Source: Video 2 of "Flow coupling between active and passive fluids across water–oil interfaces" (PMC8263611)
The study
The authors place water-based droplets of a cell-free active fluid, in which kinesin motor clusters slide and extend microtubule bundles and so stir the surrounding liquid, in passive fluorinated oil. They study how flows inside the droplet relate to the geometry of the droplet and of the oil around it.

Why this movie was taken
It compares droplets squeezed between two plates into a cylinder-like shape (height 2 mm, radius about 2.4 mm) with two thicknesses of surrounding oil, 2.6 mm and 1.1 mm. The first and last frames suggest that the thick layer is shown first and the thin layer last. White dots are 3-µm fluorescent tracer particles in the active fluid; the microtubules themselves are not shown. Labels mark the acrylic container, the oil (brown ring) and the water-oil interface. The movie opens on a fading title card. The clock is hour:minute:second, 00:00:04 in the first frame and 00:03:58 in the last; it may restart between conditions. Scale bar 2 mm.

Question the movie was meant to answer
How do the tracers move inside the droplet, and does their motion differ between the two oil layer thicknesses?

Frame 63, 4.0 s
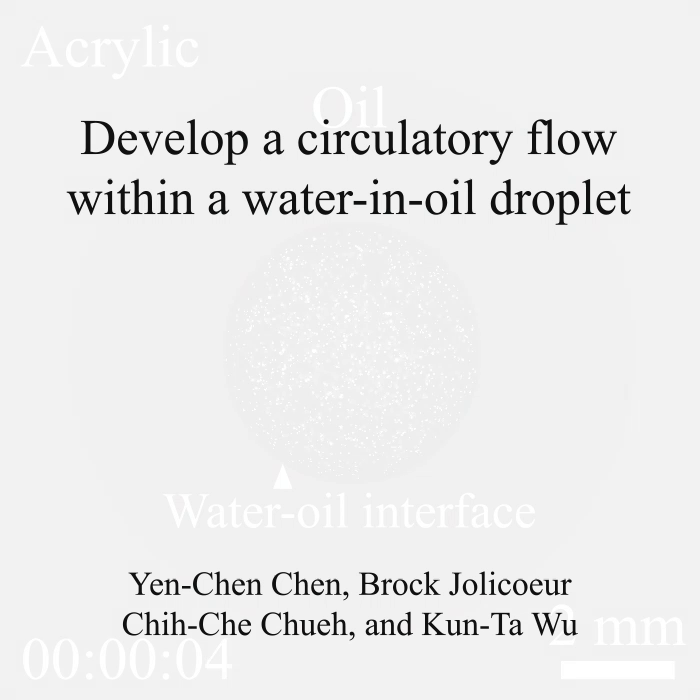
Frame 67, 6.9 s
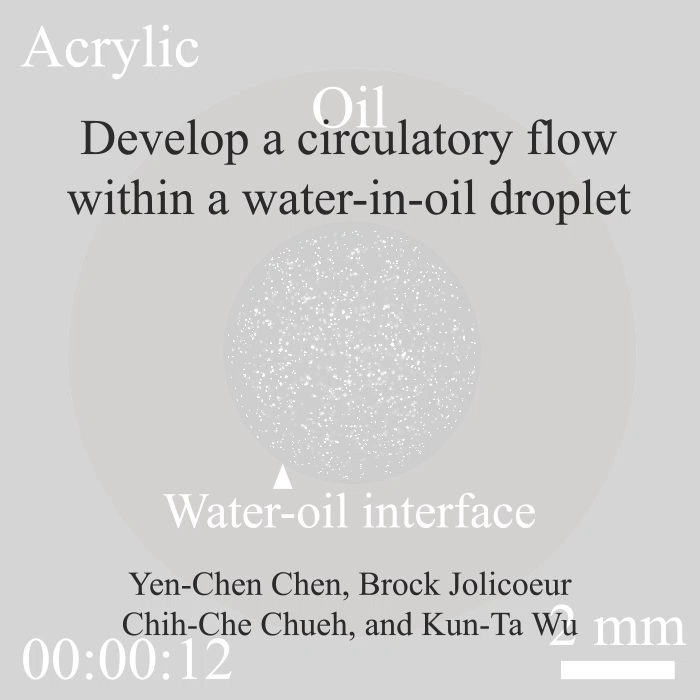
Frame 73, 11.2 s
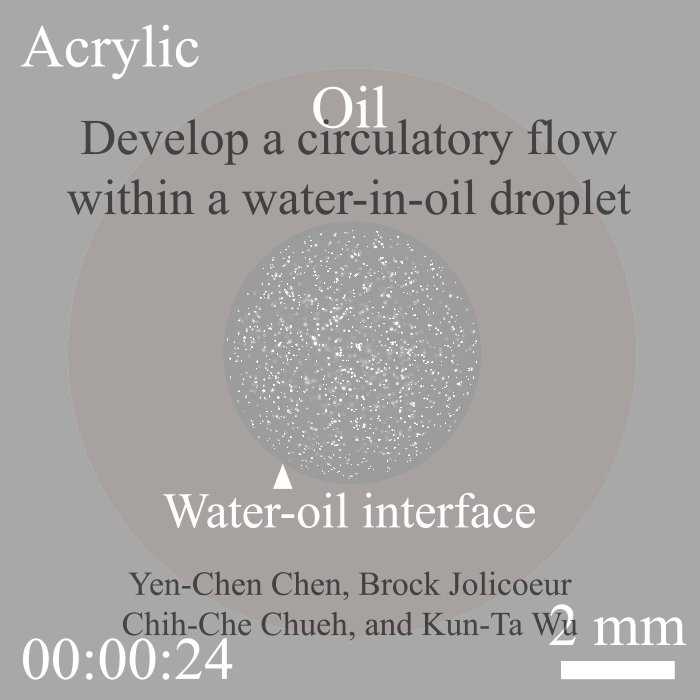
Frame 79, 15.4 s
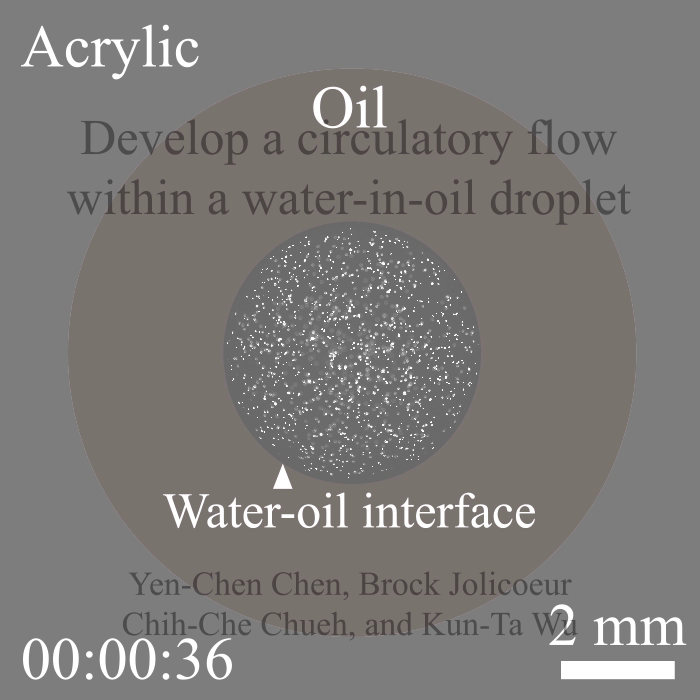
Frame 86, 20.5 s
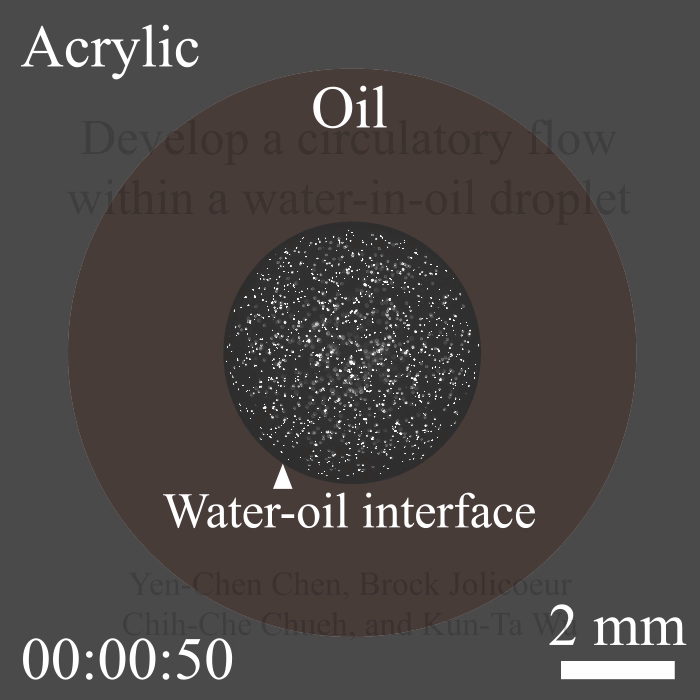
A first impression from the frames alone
Circulation may be added on top of local stirring that hardly changes with oil thickness. Thick-oil outer tracers move individually at about 10 µm/s, with a shared counterclockwise drift of about 7-8. Removing that drift in quadrature leaves about 6-7 µm/s of disordered motion. Thin-oil outer tracers move at about 7 µm/s with almost no shared drift. So thin oil seems to remove only the coherent part, while bundles keep stirring locally at nearly the same strength. If kinetic energy were simply shared between rotation and eddies, losing rotation should make the eddies faster. The subtraction is rough, because it uses mean speeds and includes tracking error, and there is one droplet per thickness.

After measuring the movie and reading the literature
Rotation adds speed; is background stirring unchanged?
In one pair of droplets, the one that does not rotate shows no faster disordered stirring to make up for its missing rotation, but one droplet switched between oil thicknesses gives opposite answers at its two switches, so whether rotation leaves the stirring unchanged is untested.

The test this claim needs, one droplet switched repeatedly under fast sampling, cannot be run on these files, and the nearest test is split: 1 of 2 switches fits.

A droplet of kinesin-microtubule fluid can rotate as a whole while its bundles stir the liquid locally. Does thinning the surrounding oil stop only the rotation?

In Video 2 I tracked tracers and separated shared rotation from disordered motion with lagged velocity products, which cancel position error and recovered known flows in synthetic movies. In the outer band the thick-oil droplet rotates at 9.0 µm/s with disordered motion of 9.3 µm/s rms; the thin-oil droplet does not rotate and has 8.0. So in 1 of 1 pair the eddies are not faster when rotation is absent, and total rms is 8.1 rather than 13.1. 'Hardly changes' is too strong: disordered energy is about a third higher with rotation, mainly in the radial direction.

Two droplets cannot show that oil is the cause. Video 3 follows one droplet through thin, thick and thin oil. Tracers could not be linked at 10 s, so I fitted displacement histograms, calibrated to about 10%. Outer disorder was 9.6, then 8.0 and 7.8 with thick oil, then 7.8 after thinning. The second switch fits. The first does not: disorder fell while total speed stayed at 9.7-9.9, as energy sharing would give; ageing would also do it. Further results against my reading: inner-band disorder fell at the second switch (8.9 to 7.3), a fast-sampled inner band was faster in thin oil (9.5 versus 7.3), and Video 4 gave less disorder with rotation, although that movie failed a sampling control.

The paper says flow speed was independent of oil thickness. Fig. 1c normalises by mean speed, so this pair's difference is not visible. Fig. 5, for shallower droplets, shows similar speeds with and without rotation, hinting at less disorder with rotation. It contains the pieces but no split, and I found none in the open literature searched. Figs 2 and 7 were not opened.

My reading: viscous active fluids have no fixed kinetic-energy budget, and rotation is probably added by the aligned layer near the interface (Fig. 4). Seen: superposed rotation and disorder, without compensation, in one pair. Untested: that oil or rotation causes the difference, that stirring is independent of rotation, and any mechanism. The firm point is narrow: this one pair does not have equal flow speeds, and batch or age may be why.

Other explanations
1. Sharing: total speed fixed, eddies slow as rotation grows, about 30%. For: paper's sentence that flow speed was independent of oil thickness; Fig. 5c,d (h = 1 mm; by eye |v| 8.6 versus 7.5 at vθ 5.8 versus 0), implying less disorder with rotation; Video 3 thin1 to thick; inner fast-sampled band; Video 4 as measured, 8.4 rotating versus 10.2, and 9.7 versus 9.25 rotating, though the control makes these unreliable. Against: Video 2 pair; Video 3 thick to thin2, total 8.5±0.4 to 7.9±0.2.
2. Batch or age differences, about 80% likely to contribute whatever else is true. For: one droplet per thickness in Video 2, radii 2.31 and 2.48 mm; stronger and faster-decorrelating fluctuations in the thick droplet in all three bands inside 0.9 R; Video 3 disorder declines over 2.5 h. Against: nothing measured excludes it.
3. Rotation raises disorder, about 15%. For: radial rms +29% in Video 2. Against: not seen in Video 3.
4. Tracking noise, under 3%: excluded by lagged covariance and synthetic controls.
5. Depth projection of the rotation over 2 mm height: may inflate azimuthal scatter in the thick droplet; cannot explain the radial excess. Not tested.

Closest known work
Nearest and only paper opened: PMC8263611 (source). Same droplets; reports COP, vθ, |v| and asserts thickness-independent flow speed. Left as new: the split into rotation and disorder for the Video 2 pair, and that this pair's total speed is not equal (13.1 versus 8.1 µm/s rms, outer band).
Seen as abstract openings only, not opened: PMC8452819 (simulated microtubule circulation in optical traps), PMC10133263 (microtubule-kinesin vortex in small water/water droplets), PMC12708656 (active-nematic simulations, jump in mean-squared velocity at the laminar-chaotic transition), PMC11481389 (bacterial turbulence spectra versus confinement height). None shows the split for an oil-bounded droplet in what I saw. Non-open papers on confined microtubule fluids could not be searched.

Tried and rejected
Local pair-matching at 10 s failed: 61-77% wrong matches against known tracks. Replaced by background-subtracted displacement histograms; on Video 2 thinned to 10 s these gave 9.4 and 7.4 against true 9.6 and 8.3 µm/s, so Video 3 carries about 10% bias, mostly underestimating non-rotating flow. In another setting the same method was up to about 25% low for thin oil in the inner band, so Video 3 inner-band values are weak. Video 4 (8.4 at 2 mm, 10.2 at 3 mm; reverse run 9.7 at 3 mm, 9.25 at 2 mm) went against my reading but is not used: 4 s steps cut the Video 2 thick values from 9.3 to 7.6-8.1 and drift from 9.0 to 5.5-6.8. Fade frames excluded.

